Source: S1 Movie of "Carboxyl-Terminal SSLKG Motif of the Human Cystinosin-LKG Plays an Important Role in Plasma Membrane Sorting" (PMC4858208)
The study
Cystinosin is a membrane protein that carries cystine out of lysosomes. Alternative splicing of its last exon gives a second isoform, cystinosin-LKG, with a different C-terminal end. The authors express fluorescently tagged versions in HK-2 cells, a human kidney epithelial line, and test how the C-terminal sequence and endocytic routes affect where the protein goes.

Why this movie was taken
It is part of the description of how this isoform behaves in living cells. HK-2 cells were transfected with cystinosin-LKG fused to EGFP (green); green shows where the tagged protein is. There is no second marker for organelles or the cell edge, and no drug treatment is stated. Single-panel confocal time-lapse; the printed clock runs from 0 to about 79 s (about 202 distinct frames, so roughly 0.4 s apart if evenly spaced). The caption says playback is 4x speed. Scale bar 25 µm.

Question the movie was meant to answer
Where is the tagged protein in a living cell, and does the signal move over time; if so, which parts move and in what directions?

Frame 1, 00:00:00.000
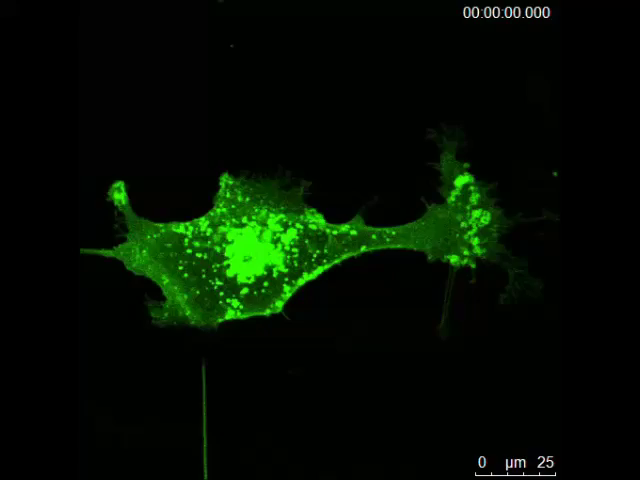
Cystinosin carries cystine out of lysosomes together with protons. In the canonical isoform, a C-terminal tyrosine motif (GYDQL) helps adaptor proteins sort it to lysosomes. From earlier work, the LKG isoform replaces that tail and also reaches the plasma membrane and other small vesicles. A membrane protein like this is made in the ER, passes through the Golgi, and then travels in carriers that motors pull along microtubules, with endocytosis returning surface protein inward. The movie asks which of these pools exist in a living HK-2 cell and which of them move.

At the start, cystinosin-LKG-EGFP already occupies several pools. The cell concentrates most of it in a saturated central mass about 15-20 µm across, probably crowded Golgi, late endosomes and lysosomes, though no marker confirms this. Separate puncta scatter through the cytoplasm and along the narrow process, and larger, partly ring-like structures gather in its spread end, suggesting the protein sits on the membranes of enlarged vesicles. The tagged protein also outlines the cell edge, ruffled margins and fine protrusions, which fits a plasma-membrane pool, although overexpression could spill protein there. One still frame cannot show whether the puncta in the process are travelling outward, returning or parked.

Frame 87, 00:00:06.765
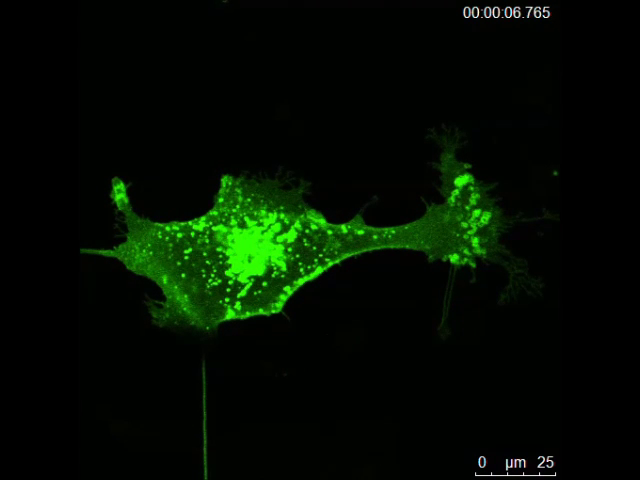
The cell is actively moving part of its cystinosin-LKG-EGFP on small, mobile carriers, while the larger pools hold their places. Puncta around the central mass change position and spacing within seconds, too fast for new synthesis or cell movement. Motor-driven steps along microtubules probably mix with local jiggling, but no common direction emerges, and look-alike puncta may cross the focal plane.

The central mass reshapes its lobed margin and its small internal gaps narrow and reopen, which supports a crowd of separate organelles rather than one solid body. Just beneath it, scattered puncta give way within about 2 s to an elongated element roughly 6 µm long, still present at the end. It could be a membrane tubule or vesicles queued on one track; saturation hides the difference.

In the narrow process, the largest punctum creeps about 2 µm away from the cell body while another holds still, so vesicles there behave individually. Where the margin faces the thin fibre, a faint sheet reaches about 2 µm farther along it, probably a spreading lamella, though a focal shift could reveal it too; one punctum leaves the brighter cytoplasm at about 5 s and heads into this sheet. The ring-like vesicles in the spread end and most of the edge pool stay nearly fixed.

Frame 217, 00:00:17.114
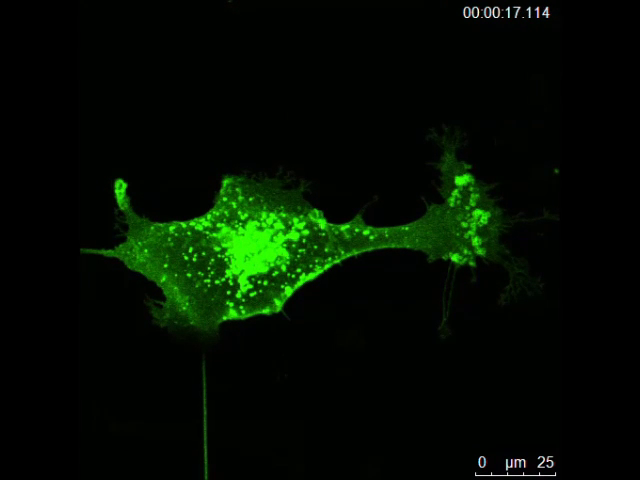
The cell keeps redistributing its cystinosin-LKG carriers around the central mass, and some now run inward from the lower margin, with no sign of the mass emptying. The elongated element beneath the mass breaks up and changes shape, and by about 12 s a short, knobbly tail adjoins the mass in its place and remains there. Vesicles separating and regrouping along a microtubule would fit; a retracting tubule is also possible, and contact with the mass does not show fusion.

One punctum leaves the margin at about 12.7 s and travels 5-6 µm in roughly 3 s, near 1.8 µm/s, to the vesicles just beneath the mass. That fits dynein, which in general carries lysosome-like organelles toward the cell centre (PMC9452499). In the sheet facing the thin fibre, the earlier punctum stops at about 8.5 s, waits about 2 s, then returns by 12 s, so a carrier can reverse within seconds. The faint sheet edge itself moves another 1-2 µm out.

The largest punctum in the narrow process keeps creeping outward, by under 2 µm, while its neighbour stays parked. Near the process base, the cell margin forms a small loop by the end, probably a membrane ruffle or a vesicle against the membrane; uptake is not shown. The large vesicles in the spread end remain nearly fixed.

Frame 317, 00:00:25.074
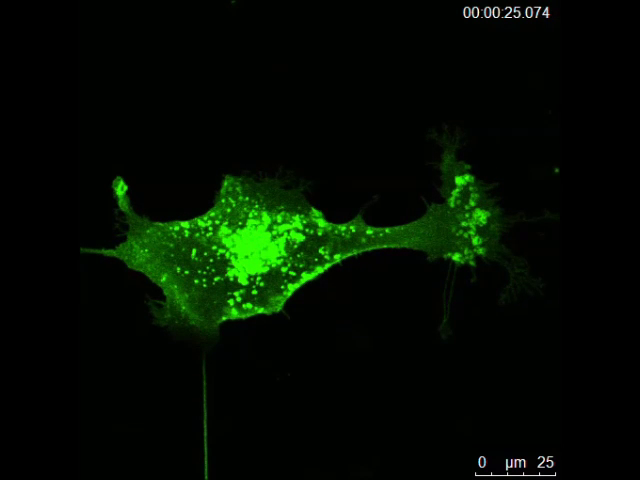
The cell now sends cystinosin-LKG carriers outward from the central mass in stages, with a stop on the way to the lower margin. The knobbly tail thins and detaches between about 18 and 21 s; its bulky leading end advances only 1.5-2 µm and parks about 5 µm short of the edge, with smaller vesicles strung behind it. From about 22.7 s an elongated carrier separates from the parked body and continues toward the margin, covering 3-4 µm by 25 s, near 1.5 µm/s. This suits plus-end microtubule transport, probably by a kinesin. The group splitting into independent parts suggests separate vesicles sharing a track and weakens the retracting-tubule idea. The carrier has not reached the membrane, so delivery is not shown.

The narrow process carries opposite traffic. One punctum steps about 2.5 µm toward the cell body at 19-21 s and parks, and a small spot against the lower edge of the process slides inward about 7 µm from 18 to 25 s, near 1 µm/s; it could be a vesicle just under the membrane or a travelling membrane fold. The largest punctum still creeps outward, so vesicles move both ways there.

The faint sheet facing the thin fibre extends about another micrometre. The spread-end vesicles and most of the edge pool hold their positions.

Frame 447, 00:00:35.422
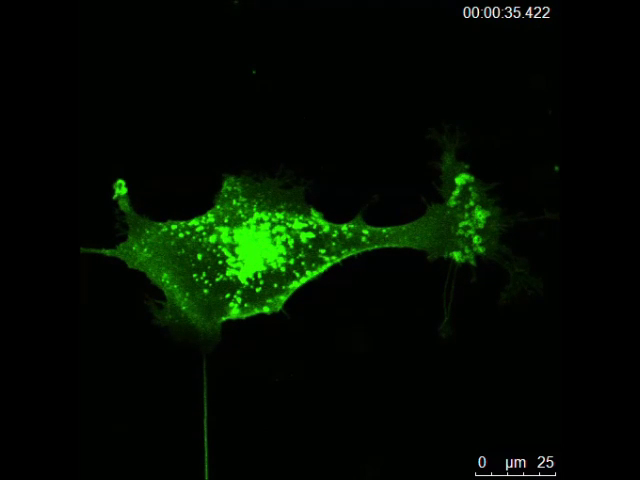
The cell now runs cystinosin-LKG carriers both ways between the central mass and the lower margin. The elongated outward carrier covers about another 5 µm, reaches the margin by about 28 s and stays parked against it. Meanwhile at least two smaller puncta leave the margin between about 26.5 and 30.5 s and run 4-5 µm inward in about 2 s each, near 2 µm/s, to vesicles just beneath the mass. Kinesin and dynein acting on different vesicles at once would explain this; no motor is labelled. Other carriers near the edge only shuffle places, and by 35 s several form a short column ending at the membrane, perhaps held by cortical actin or tethers. No vesicle visibly empties into the membrane, so delivery remains unproven.

In the narrow process, the largest punctum ends its outward creep, 5-6 µm in all, at about 26-31 s and turns back by 34-35 s. The spot against the lower edge slows and nearly stops after another 2-3 µm inward. Both fit vesicles whose motors disengage or switch.

Around the mass, puncta continue to separate and regroup while its position holds. The faint sheet along the thin fibre gains about another micrometre. The ring-like vesicles in the spread end again shift very little, so mobility still differs between pools.

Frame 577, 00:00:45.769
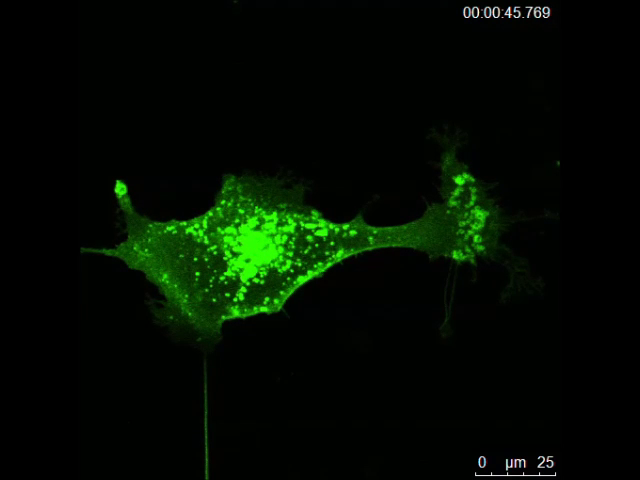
The cell links the carriers near the lower margin to the central mass with a chain of cystinosin-LKG vesicles, built from both ends. A lobe of the mass stretches about 2 µm outward from 39.5 s while vesicles of the loosening column line up below it, and the two touch by about 41-42 s. The chain's largest lower body moves inward only about 1 µm by 46 s, and two small puncta beneath it move up to join it by 43.5 s. Other vesicles parked under the mass on the side nearer the process draw in by 2-3 µm. Short dynein-driven steps would fit those moves, while the lobe goes the other way, so this is not one sustained return. Other puncta stay at the edge, and no fusion is shown.

Into the sheet facing the thin fibre, one punctum travels about 7 µm outward between 36 and 40 s and stops near its edge, which now hardly advances. In the narrow process, the largest punctum comes back about 4 µm toward the cell body.

The loop at the tip of the short upper protrusion tightens into a smaller ring, probably a ruffle folding or a vesicle rounding up; uptake remains unproven. In the spread end, the upper vesicle group opens into a looser arc while its neighbours hold, so this pool is slow rather than fixed.

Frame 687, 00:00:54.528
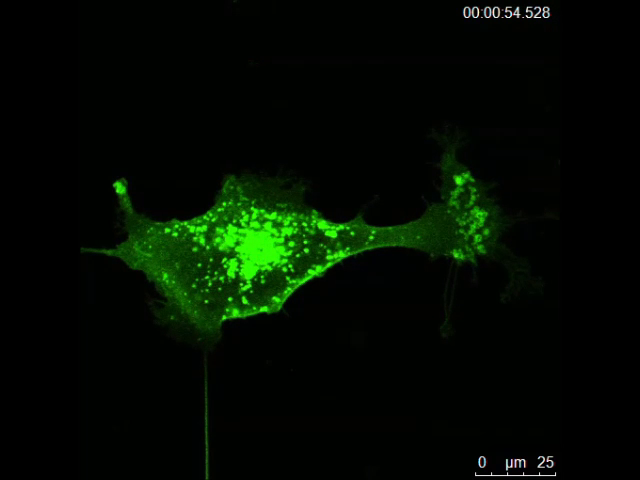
The cell first stalls, then splits, its chain of cystinosin-LKG carriers. The chain's puncta bunch into short, elongated groups by about 50-51 s without collapsing into the central mass. From about 53 s the upper group closes on the mass, while the lower one separates and shifts slightly back toward the margin. Opposing kinesin and dynein, or different motors winning on different vesicles, would explain this better than one inward run. A smaller punctum meanwhile appears near the margin at about 51 s and runs almost 4 µm inward in 3-4 s to join the upper group, so inward transport still works beside the stalled chain. Several puncta remain at the edge.

The largest punctum from the narrow process moves about 5 µm farther into the cell body and merges with the vesicles near the process base by 50 s, completing the return. Another vesicle group there shifts roughly 2 µm the opposite way, toward the process.

The central mass loosens on the side away from the process, where lobes and small gaps separate from the core, again fitting a crowd of organelles. The ring at the short protrusion's tip loses its clear lumen and becomes irregular, which favours a folding ruffle over a stable vesicle. In the spread end, one vesicle emerges on the outer side from about 50 s while most of its neighbours hold.

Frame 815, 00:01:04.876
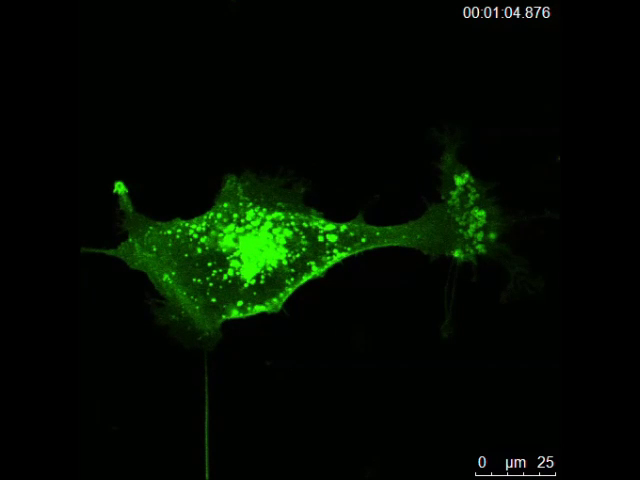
The cell resolves the chain of cystinosin-LKG carriers in two opposite directions. Its upper half forms a hooked group just beneath the central mass at about 56 s and shortens against it, leaving only a few puncta at the tip by 60-61 s. Its lower half goes the other way: the detached body moves about 3 µm outward and joins vesicles at the margin by about 59 s, some of which slide along the edge to meet it. The cytoplasm between mass and margin is then largely clear. Dynein on one part and kinesin on the other would fit, though some vesicles may have left the focal plane; neither arrival shows fusion.

A single small punctum still runs inward from near the margin, about 4 µm at 57-60 s, then parks halfway to the mass, so clearing is not complete.

Near the process base, the large vesicle group resolves into separate round bodies without entering the process. In the spread end, one vesicle drifts 2-3 µm outward, away from its neighbours, at about 0.25 µm/s, far slower than the runs beneath the mass. The short protrusion's tip becomes an open, uneven arch, further supporting a ruffle.

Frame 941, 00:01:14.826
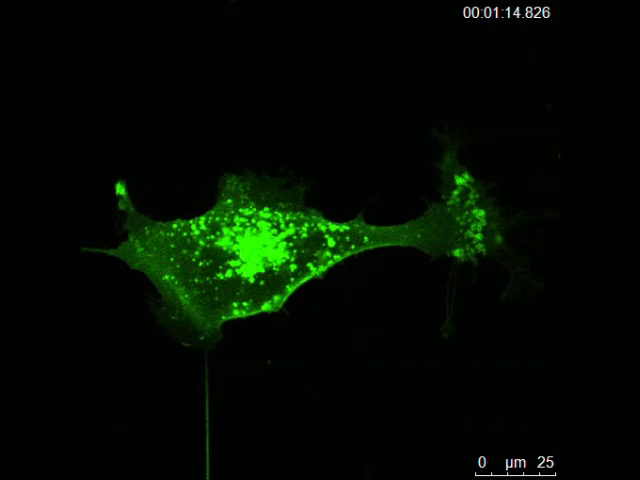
The cell now moves cystinosin-LKG carriers along its lower margin rather than across to the central mass. A margin group already sliding at 65 s runs toward the narrow process, covering about 5 µm by 67 s at roughly 2 µm/s, which is too fast and too straight for jiggling and fits transport on a track parallel to the edge, microtubule or actin. It leaves a gap, and the remaining vesicles settle into two clusters by about 75 s; neither visibly fuses with the membrane. No large group crosses between mass and margin, and that cytoplasm stays largely clear.

Into the sheet facing the thin fibre, another punctum runs outward 5-6 µm in about 2 s near 71 s and stops beside the edge. On the side away from the process, scattered puncta line up as short rows against the mass by about 70-71 s, but about as many remain farther out, so this looks like local regrouping rather than net inward collection.

Near the process base, vesicles form a row along the upper margin, while one large body stays nearby. In the spread end, the separated outer vesicle moves roughly 2 µm farther out and dims, probably leaving focus.

The protrusion's open arch closes into a compact tip with a small ring below, consistent with continued ruffling; uptake remains unproven.

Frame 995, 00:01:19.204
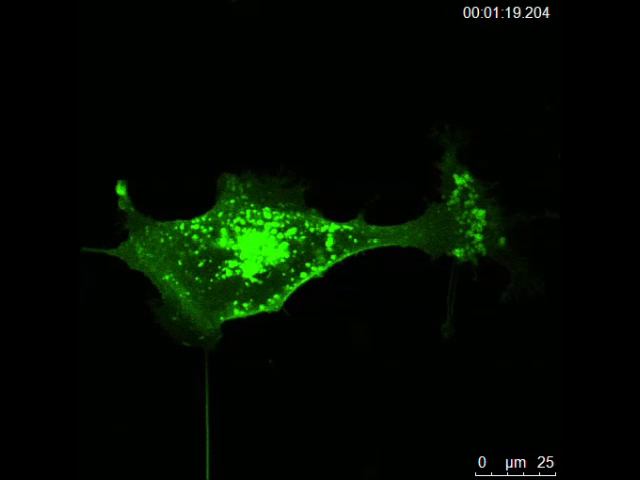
The cell ends the movie still sorting cystinosin-LKG carriers locally, with no group crossing between the central mass and the lower margin. The tighter of the two margin clusters loosens into separate puncta along the membrane, so these groupings last only seconds, which favours weak or repeated tethering over stable docking; none visibly fuses.

On the side away from the process, a lobe of the central mass separates from the saturated core by about 77-79 s, again as expected of crowded organelles. Near the process base, the large round body becomes a column about 4-5 µm long reaching toward the upper-margin row, probably by smaller vesicles lining up with it, though a tubule is possible. Farther along the process, a punctum steps about 3 µm outward in the last 2 s, so traffic there still goes both ways.

In the spread end, the outer vesicle brightens at about 77 s and fades again as it moves about 1 µm farther out, which supports movement through the focal plane rather than loss. Most neighbours and the edge pool hold their places, and the sheet along the thin fibre keeps its outline with two parked puncta inside. Over 79 s the protein occupies both mobile and nearly stationary compartments, without visible net emptying of the mass, although saturation would hide small losses.

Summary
Cystinosin-LKG is a membrane protein, so the cell can move it only along with the membranes that carry it. Throughout the movie, this HK-2 cell keeps most of the tagged protein in a central mass, probably crowded late endosomes, lysosomes and Golgi. The rest lies on scattered vesicles, on larger ring-like vesicles in the spread end, and along the cell edge and protrusions.

Vesicles move both ways between the mass and the lower margin. A group leaves the mass at 18-21 s, parks halfway, and part of it reaches the margin by about 28 s. Single puncta run inward at 13-16, 27-30, 51-55 and 57-60 s, at roughly 1-2 µm/s. A chain links margin and mass by 41-42 s, stalls, and splits from 53 s: its upper half closes on the mass and its lower half joins the margin by 59 s. In the narrow process, the largest punctum creeps outward 5-6 µm by about 30 s and then returns about 10 µm into the cell body by 50 s. Lysosome-like organelles generally move both ways on microtubules with kinesin and dynein (PMC9452499), which would explain this, though neither motor was labelled. The spread-end vesicles shift slowly, and the mass does not visibly empty.

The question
The movie answers most of the question. It clearly shows the protein in a central mass, on vesicles and at the cell edge (0 s), and shows that vesicles move while the mass and most spread-end vesicles hold their places (compare 0, 45.8 and 79.2 s). Directions are mixed: outward from the mass at 18-28 s, inward in the runs above, along the margin at 64-67 s, and both ways in the narrow process, with no common direction overall. Speeds differ widely, from about 0.2 µm/s for the largest process punctum on its way out to about 2 µm/s for the fastest runs. Without markers, the organelles cannot be named. Neither fusion with the plasma membrane nor uptake from it is shown, overexpression may enlarge some pools, and uneven fading across the cell suggests bleaching with some focal change.

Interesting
1. Ring-like vesicles gather in the spread end, far from the central mass, and barely move; one leaves the group from about 50 s and drifts outward 5-6 µm by 79 s. They could be endosomes or lysosomes held locally, or compartments swollen by overexpression. I am confident of the low mobility, but not of their identity. LAMP1 and EEA1 markers, a fluid tracer, and low or endogenous expression would test this.

2. The protein concentrates at the tip of the short upper protrusion, which changes from loop to ring to arch to compact tip. Ruffling with local membrane folding seems likely, and macropinocytosis is possible. Confidence is moderate for ruffling and low for uptake. An actin reporter, fluorescent dextran and a general membrane marker would separate these from simple membrane crowding.

3. The faint margin facing the long thin fibre reaches about 5-6 µm farther along it between 0 and about 40 s, then stops. Puncta run into this sheet at 5-8, 36-40 and 70-72 s; the first returns by 12 s and the later two stay. Lamellar spreading along a retraction fibre or membrane bridge seems likely, with vesicles supplied to it, but a focal change could also reveal a sheet already there. Confidence is high for the vesicle runs and moderate for spreading. Z-stacks with membrane and actin markers would decide.

